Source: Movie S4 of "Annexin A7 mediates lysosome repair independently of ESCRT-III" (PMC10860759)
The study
The authors damage lysosomes in cultured human cancer cells with LLOMe, a compound converted to a membrane-lysing form inside endolysosomal compartments, and ask which annexins (calcium- and phospholipid-binding proteins) take part in the response and in lysosome repair.

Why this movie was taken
It is one of a set comparing different annexins under the same treatment. Live MCF7 human breast carcinoma cells stably express EGFP-galectin-3 (green), which reports lysosomal damage because it binds sugars inside lysosomes that become accessible when the membrane leaks. They also transiently express annexin A2-mRFP (red). LLOMe (5 mM) is added after the first frame. Single merged panel, spinning-disk confocal. The printed clock runs from 0 to about 14 min 58 s; the methods state 12 min at six frames per minute for this construct, so the exact frame interval is unsure. Scale bar 9 µm.

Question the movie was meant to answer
How are galectin-3 and annexin A2 each distributed in the cells over time after LLOMe is added, and does either distribution change?

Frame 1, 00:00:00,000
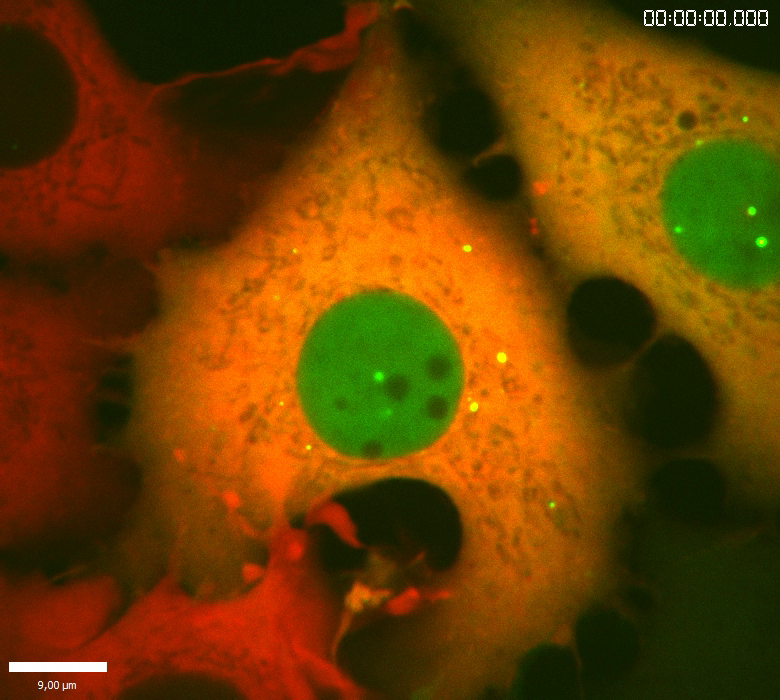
Before LLOMe, both reporters are mostly soluble, as expected when most lysosomes are intact. Lysosomes keep their sugar-coated inner surface sealed from the cytosol, so galectin-3 has nothing there to bind. Once LLOMe is converted inside them to its membrane-lysing form, leakage should expose those sugars and gather galectin-3 into puncta. Escaping calcium could also drive annexin A2 from the cytosol onto phospholipid membranes, and the movie tests whether it moves.

In the central cell, EGFP-galectin-3 fills the cytoplasm and nucleus but is low in several round nuclear bodies, probably nucleoli. Annexin A2-mRFP spreads through the cytoplasm and is nearly absent from the nucleus, consistent with the nuclear export known for this protein. Unlabelled organelles, the elongated ones probably mitochondria, exclude the soluble proteins and appear as shadows. Neighbouring cells differ in expression; several carry annexin A2 with little galectin-3, and annexin A2 is strong in their folds and protrusions.

A few galectin-3 puncta already exist. The cytoplasmic ones may be spontaneously damaged lysosomes or aggregates of overexpressed protein; those within the nuclear outline are unlikely to be lysosomes. Annexin A2 enrichment at these spots cannot be judged over its bright cytosolic pool. They set the baseline for new damage.

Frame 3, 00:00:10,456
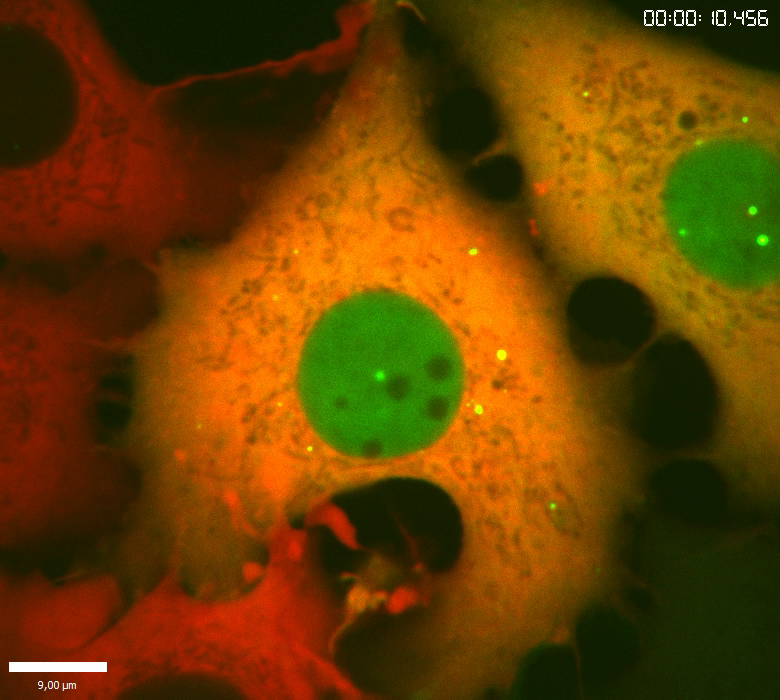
The lysosomes show no clear response yet, as expected about 10 s into the clock with LLOMe added only after the first frame. The compound must still reach the endolysosomes and, as known from other work, be converted there by cathepsin C before it can lyse the membrane. EGFP-galectin-3 remains diffuse in cytoplasm and nucleus, and its pre-existing cytoplasmic puncta persist. Two near the nucleus of the central cell shift by roughly half a micrometre while another barely moves, so they probably ride on mobile organelles, though drifting aggregates would look similar. A faint punctum near that cell's edge and a brighter one in the neighbour could be early damage, but small organelles drifting into focus explain them equally well; a faint nuclear spot fades similarly.

Annexin A2-mRFP stays cytosolic and out of the nucleus, without visible recruitment to vesicles. Its thin processes in the gap beside the central cell rearrange, probably ordinary protrusion movement.

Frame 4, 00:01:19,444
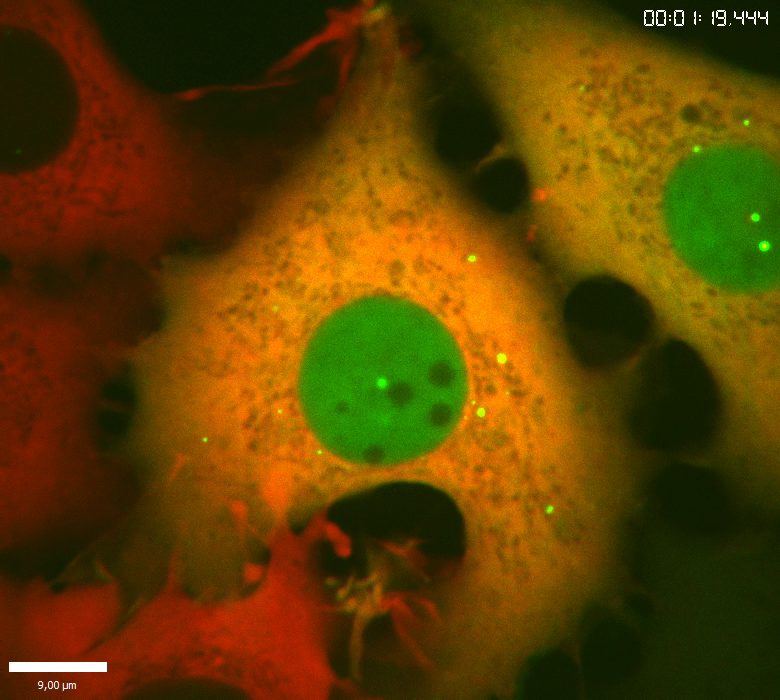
Most lysosomes still hold their membranes closed to galectin-3 a little over a minute into the clock. Nothing was recorded for the 69 s before this frame, and the cells come back shifted together by about 0.3 µm with a slightly wider nuclear profile, so LLOMe was probably added in this pause and the focus moved a little. The cells may therefore have had the compound for no more than about a minute.

EGFP-galectin-3 remains soluble in cytoplasm and nucleus, and nearly all the bright puncta in the central cell were there before. One small punctum toward its left edge has sharpened, while others dim, including one at the edge of the right-hand neighbour's nucleus; the focus change or organelle movement explains these as well as new leakage. Annexin A2-mRFP shows no rings or puncta on vesicles and stays out of the nucleus, so any calcium released so far has not visibly moved it.

The mitochondria-like shadows keep their length, a median near 0.9 µm in the central cell before and after the pause, so they show no early fragmentation. Annexin A2-rich protrusions between cells have thinned and branched, showing active remodelling of the cell edge, which LLOMe need not have caused.

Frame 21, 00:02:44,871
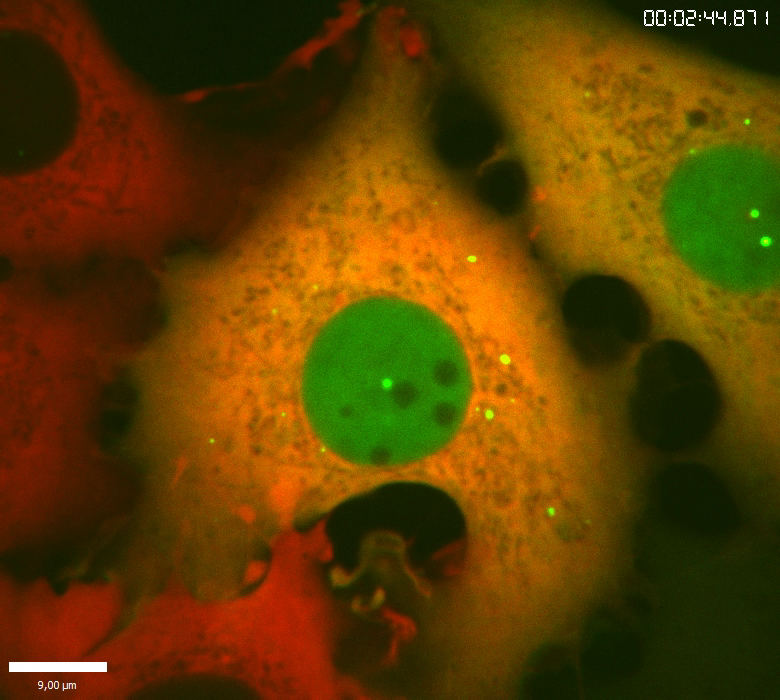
The lysosomes still give no broad damage response nearly three minutes into the clock. The central cell keeps its larger galectin-3 puncta, and most EGFP-galectin-3 remains soluble. A few faint specks now show among them, for example beside the cluster right of the nucleus. They could be the first leaky lysosomes, but they are too few and too near the flicker to tell from small organelles entering focus. Annexin A2-mRFP forms no vesicle rings or puncta, so membrane binding remains undetected over its cytosolic pool.

The clearest activity is at the cell borders. In the gap below the nucleus, branched processes give way to a curved edge, first faint at about 2:04 and distinct five seconds later. It carries both reporters, so it probably belongs to a double-expressing cell extending a thin lamella or ruffle; the annexin A2-rich finger from the neighbour shortens late. Actin remodelling probably drives this, with no evident link to LLOMe. The central cell's mitochondria-like shadows keep their length, so nothing yet points to mitochondrial fragmentation.

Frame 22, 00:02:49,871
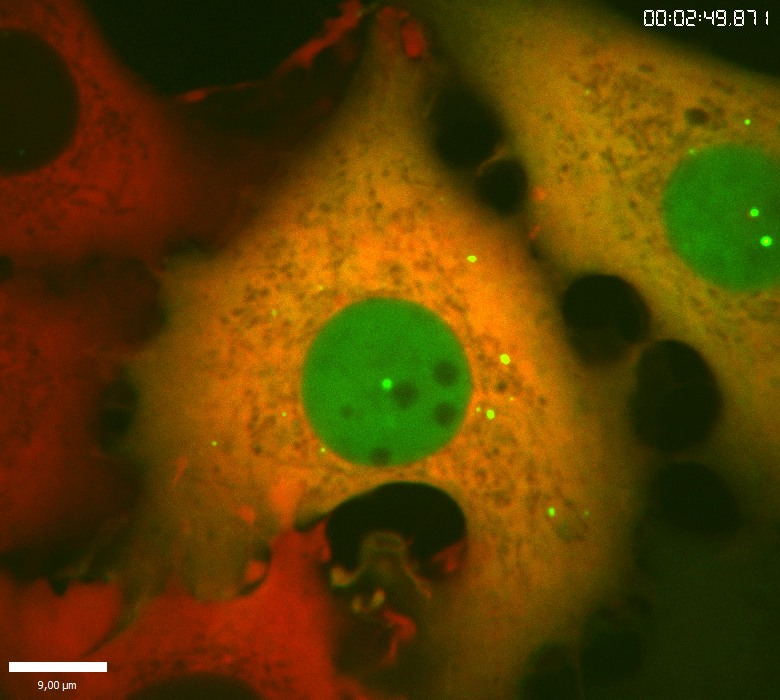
The lysosomes show no new damage response over these five seconds. EGFP-galectin-3 stays largely soluble, and the same puncta carry over in the central cell and its neighbour. The faint specks beside the cluster right of the nucleus persist, which makes them more likely to be real small structures than noise, but persistence alone does not show that they have just begun to leak.

Some faint puncta move independently. One above and left of the nucleus shifts by about half a micrometre, roughly 0.1 µm per second, while the larger puncta barely move. That fits small vesicles jostling or making short motor-driven steps among less mobile bodies, though small protein aggregates could also drift this way.

Annexin A2-mRFP remains cytosolic and excluded from the nucleus, with no rings or puncta on vesicles, so any calcium leak is still too small or too local to visibly redistribute it.

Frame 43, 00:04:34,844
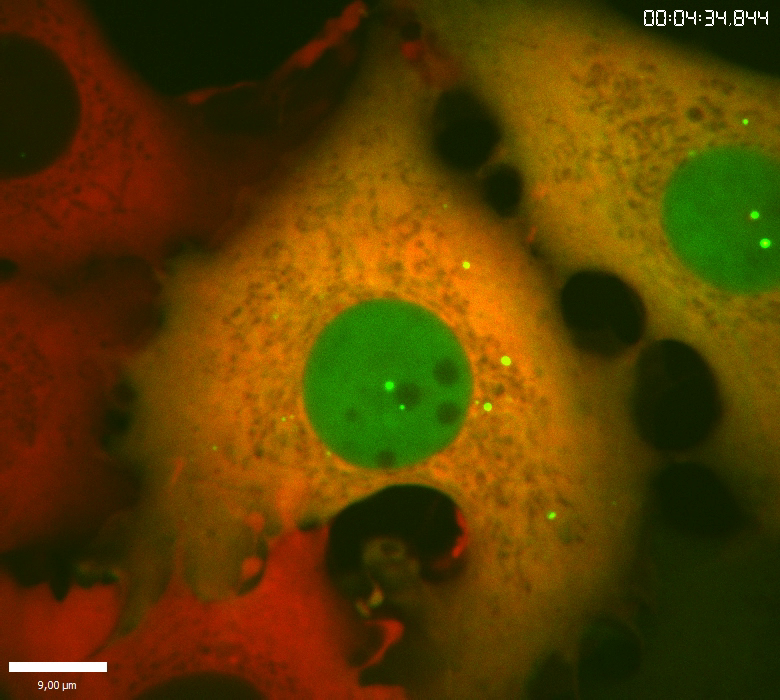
More than four and a half minutes into the clock, the lysosomes still show no widespread leakage. EGFP-galectin-3 stays mostly soluble and its larger cytoplasmic puncta persist. A faint pair now lies left of the central nucleus, but the punctum near the left edge and one speck right of the nucleus have dimmed, so damage is not clearly accumulating.

The clearest change in galectin-3 lies within the nuclear outline, where a small spot is distinct by about 4:05, still there 30 s later and drifting by roughly 0.8 µm. A similar small spot lay near this place before treatment and then faded, so a mobile nuclear aggregate or body returning to focus is likelier than a new one, though a vesicle pressed above or below the nucleus is possible.

Annexin A2-mRFP shows no vesicle recruitment. Its visible change is at the cell border, where an annexin A2-rich protrusion climbs the right side of the gap by about 3:45, then thins, while the double-expressing lamella fades. Ordinary actin-driven remodelling would explain this. Thread-like organelle shadows in both neighbours argue against progressive mitochondrial fragmentation.

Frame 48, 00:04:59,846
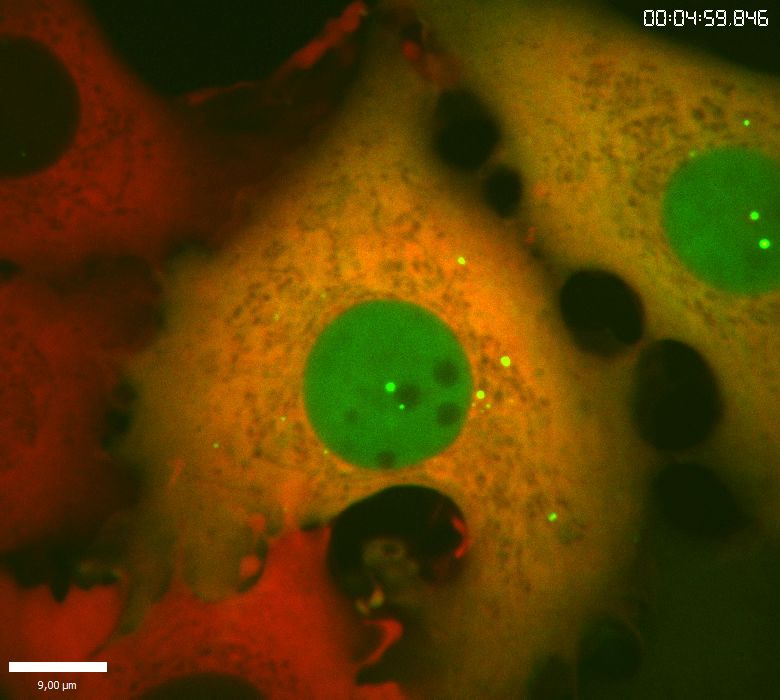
The lysosomes still show no widespread damage at about five minutes: most EGFP-galectin-3 remains soluble, and the main cytoplasmic puncta are those already present.

The clearest activity is transport or jostling. The bright galectin-3 punctum right of the central nucleus moves about 1.3 µm up toward the nuclear edge in 25 s, mostly in the same direction, while the larger one above it stays put. A mobile damaged endolysosome making short motor-driven steps would explain this, though an aggregate carried by moving cytoplasm is possible. Two faint specks become clear in its wake; they may be small leaky vesicles, fragments or neighbours entering focus. One of the faint pair left of the nucleus is lost, so puncta are not clearly accumulating.

The newer nuclear spot persists and keeps its place beside the older one, favouring a nuclear body or aggregate over a passing vesicle.

Annexin A2-mRFP remains cytosolic, without visible enrichment on the moving punctum or rings elsewhere, and its border protrusions change little.

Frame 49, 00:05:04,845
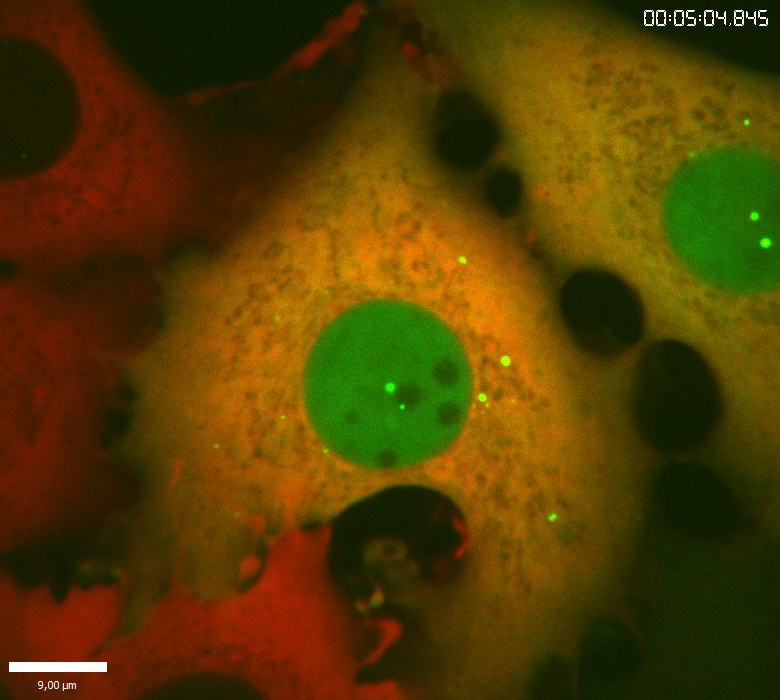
The lysosomes show no new damage response over these five seconds: EGFP-galectin-3 stays mostly soluble and no new bright puncta appear. The mobile galectin-3 punctum right of the central nucleus has stopped its upward run and slipped back about 0.4 µm, while the larger punctum above it and the nucleus hold still. A pause or short reversal suits an endolysosome pulled by opposing motors or jostled in crowded cytoplasm, but an aggregate could do the same, so the earlier run is weaker evidence for sustained transport.

The brighter speck in its wake now lies about 0.8 µm from it instead of 1.3 µm, and has dimmed. They may share a small organelle cluster, but nothing shows contact or fusion. The paired nuclear spots keep their places, again favouring nuclear bodies or aggregates.

Annexin A2-mRFP remains cytosolic, with no visible enrichment on these puncta, and its border protrusions are essentially unchanged.

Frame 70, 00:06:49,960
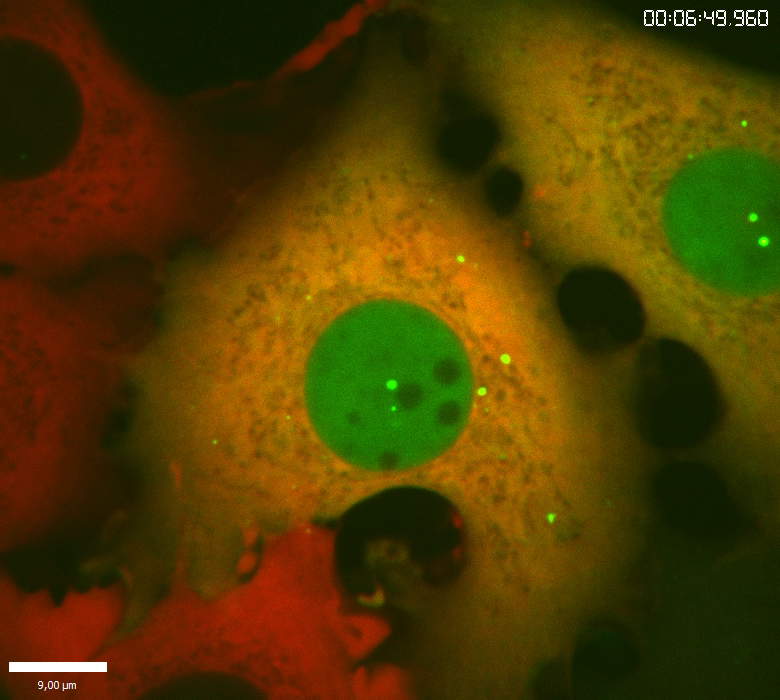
The lysosomes still show no broad damage response nearly seven minutes into the clock: EGFP-galectin-3 remains mostly soluble, and the brightest cytoplasmic puncta are the established ones. A few faint specks are scattered through the central cell's cytoplasm, but others have been lost, including one at the lower left nuclear edge, so leakage is not clearly accumulating there. One spot at the upper edge of the annexin A2-rich cell does brighten steadily from about 6:15, as an endolysosome slowly loading galectin-3 might, though slow movement into focus would look the same.

The mobile punctum right of the central nucleus wanders down and back by about 1 µm or less, more like confined jostling than sustained transport. The smaller spot within the nuclear outline fades, reappears, then jumps about 1 µm in 15 s relative to its stationary larger neighbour. This corrects my view that the pair keeps its places: the smaller one may be a mobile nuclear aggregate, or a vesicle above or below the nucleus.

Annexin A2-mRFP forms no vesicle rings or puncta. In the gap below the nucleus, an annexin A2-rich process breaks into short segments while the neighbour's looped protrusion becomes a filled, pointed one, probably through continuing actin remodelling.

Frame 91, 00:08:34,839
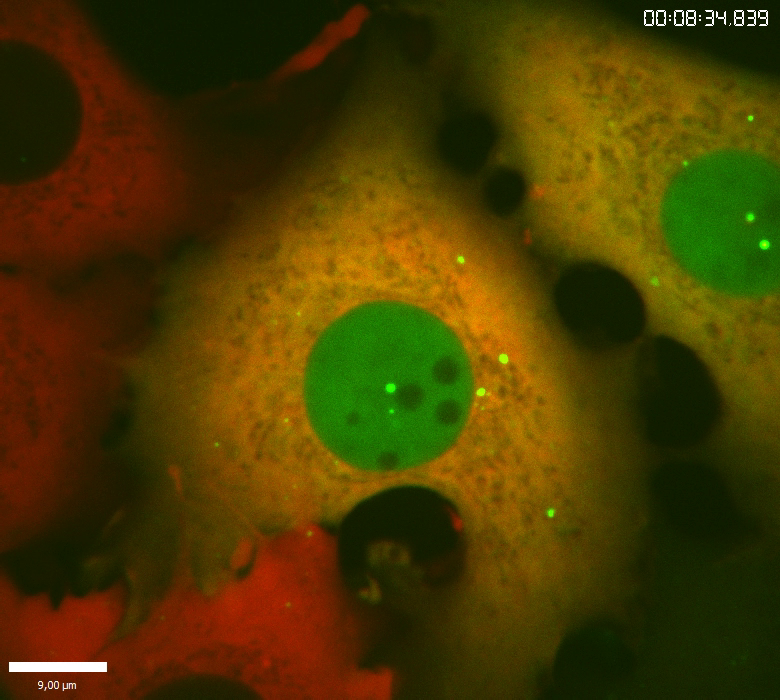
The lysosomes still show no broad damage response at about eight and a half minutes, but the first credible fresh leakage appears, mostly outside the central cell. In the annexin A2-rich cell, the spot at its upper edge keeps brightening to about 7:55, then loses about a third of its signal. A second spot deeper in that cell becomes clear by about 7:50 and doubles in brightness over the next 45 s, with fainter specks around it. Gradual brightening is what galectin-3 loading onto newly exposed sugars should look like, although slow movement into focus is not excluded. In the right-hand neighbour, a punctum becomes clear below and left of the nucleus by about 7:45 and stays for 50 s. The speck at the central cell's lower left nuclear edge is visible again, so its earlier loss was probably movement or focus, not repair.

Annexin A2-mRFP remains cytosolic, with no distinct vesicle rings. In the annexin A2-rich cell, the pointed protrusion into the gap becomes blunt within about a minute, then withdraws by some 3 to 4 µm. Actomyosin contraction or loss of adhesion could drive this retraction; a link to LLOMe is not shown.

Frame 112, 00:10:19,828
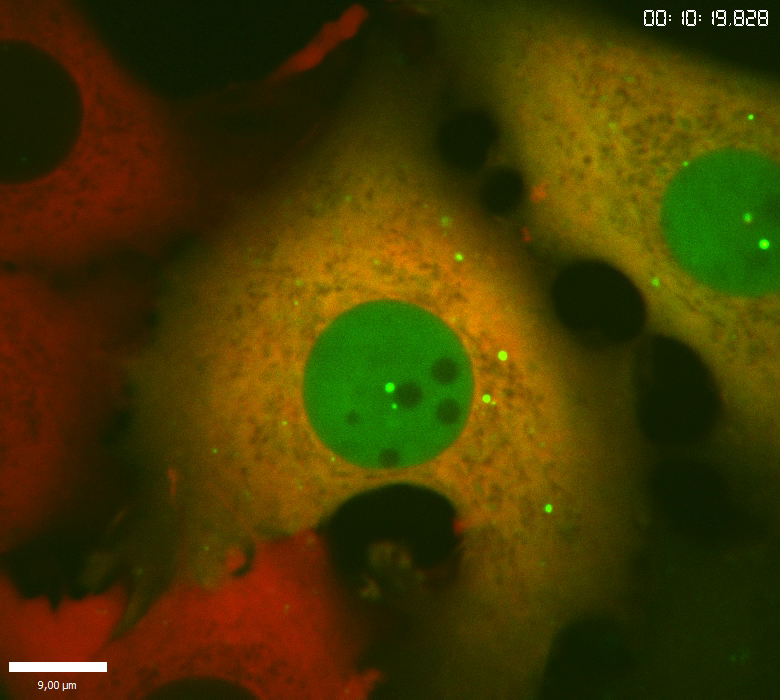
The lysosomes are probably beginning to leak in larger numbers, though far from all of them, at just over ten minutes into the clock. The central cell now holds about 15 distinct cytoplasmic galectin-3 puncta, where it held about 10 during the first several minutes, while the nuclear profile and nucleoli stay equally sharp, so a focus shift does not explain the rise. A soft-edged patch nearly 1 µm wide emerges above its upper right punctum by about 10:05 and persists for 15 s. An endolysosome beginning to admit galectin-3 could look like this, as could one entering focus; fainter specks appear farther up the cell. The newer punctum in the right-hand neighbour has lasted about two and a half minutes, favouring a stable structure, whereas the spot near the annexin A2-rich cell's upper edge is lost, through repair, clearance or movement out of focus.

Annexin A2-mRFP remains mostly cytosolic, without vesicle rings or visible enrichment at the new patch. The annexin A2-rich cell withdraws its corner beside the gap, widening the cell-free space, probably through continued actomyosin contraction or weakened adhesion. The smaller nuclear spot again shifts beside its steadier partner, consistent with a mobile body.

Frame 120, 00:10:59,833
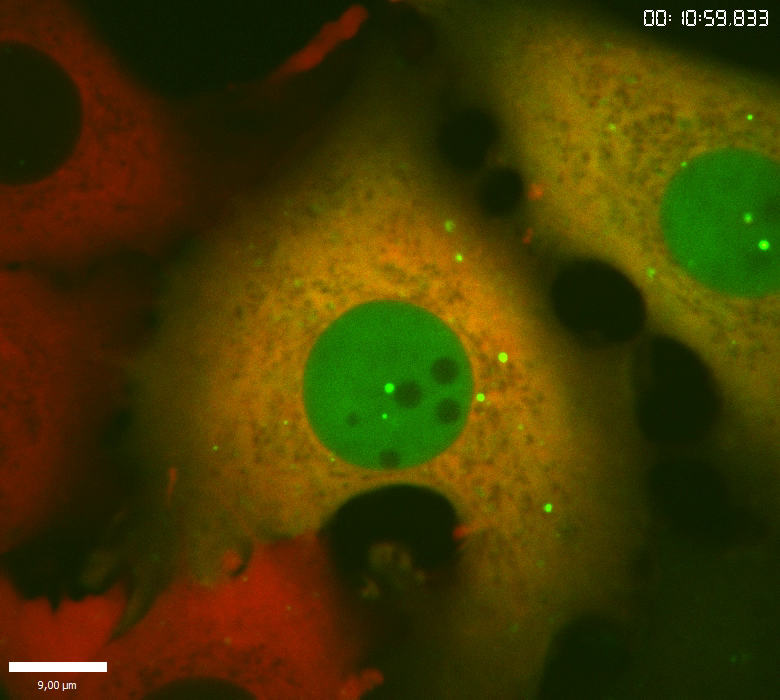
The lysosomes still show no widespread leakage at eleven minutes, but the best candidate for new damage holds up. In the central cell, the soft galectin-3 patch above the upper right punctum has now lasted nearly a minute and looks brighter and more compact. A leaking endolysosome gathering galectin-3 onto its exposed sugars would look like this, although the structure settling into focus could also sharpen it. A spot in the upper left part of the right-hand neighbour's cytoplasm becomes clearer too, while that cell's newer punctum shifts almost 1 µm and softens, so mobility and focus still limit any count.

The mobile punctum beside the nucleus moves about 0.5 µm toward the nuclear edge and its small companion is lost from view, with no visible fusion. The smaller nuclear spot drifts over 1 µm, away from its steady partner, as a freely moving nuclear body might.

Annexin A2-mRFP remains cytosolic, with no ring or clear enrichment at the persistent patch, and its border protrusions barely change.

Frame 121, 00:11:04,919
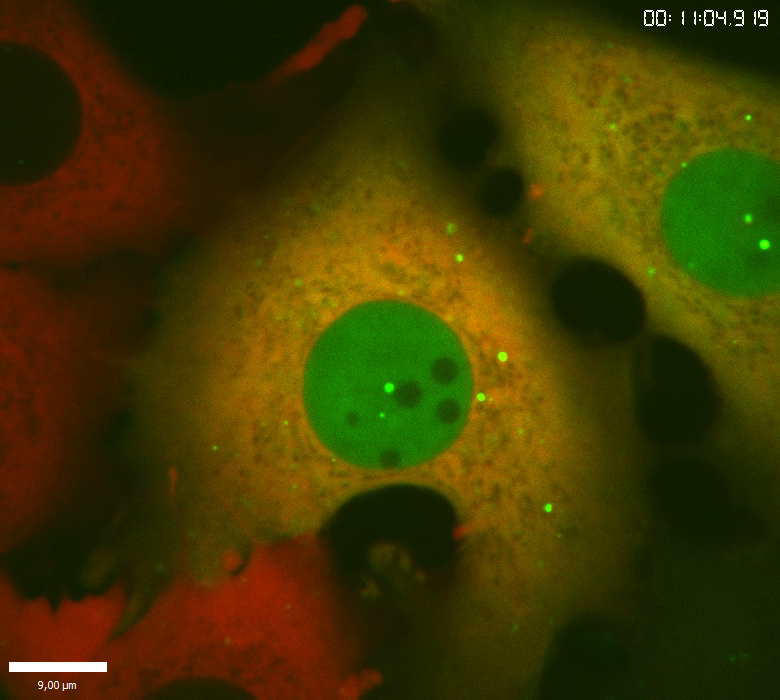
The lysosomes show no new damage response over these five seconds: EGFP-galectin-3 stays mostly soluble and the established puncta persist. The best candidate for fresh leakage, the galectin-3 patch above the upper right punctum, shifts by about 0.3 µm and looks softer and dimmer again. Its earlier compaction is therefore weak evidence for progressive galectin-3 loading, since a structure moving slightly through focus would vary in the same way.

A small speck is visible again about 0.9 µm from the mobile punctum beside the central nucleus. If it is the same companion, its earlier disappearance was movement or focus, which argues against fusion or repair and suggests the two belong to a loose organelle cluster. The smaller nuclear spot drifts about 0.25 µm while its larger partner holds still, as a small mobile body would.

Annexin A2-mRFP remains cytosolic, with no vesicle rings or enrichment at these puncta, and the cell borders are unchanged.

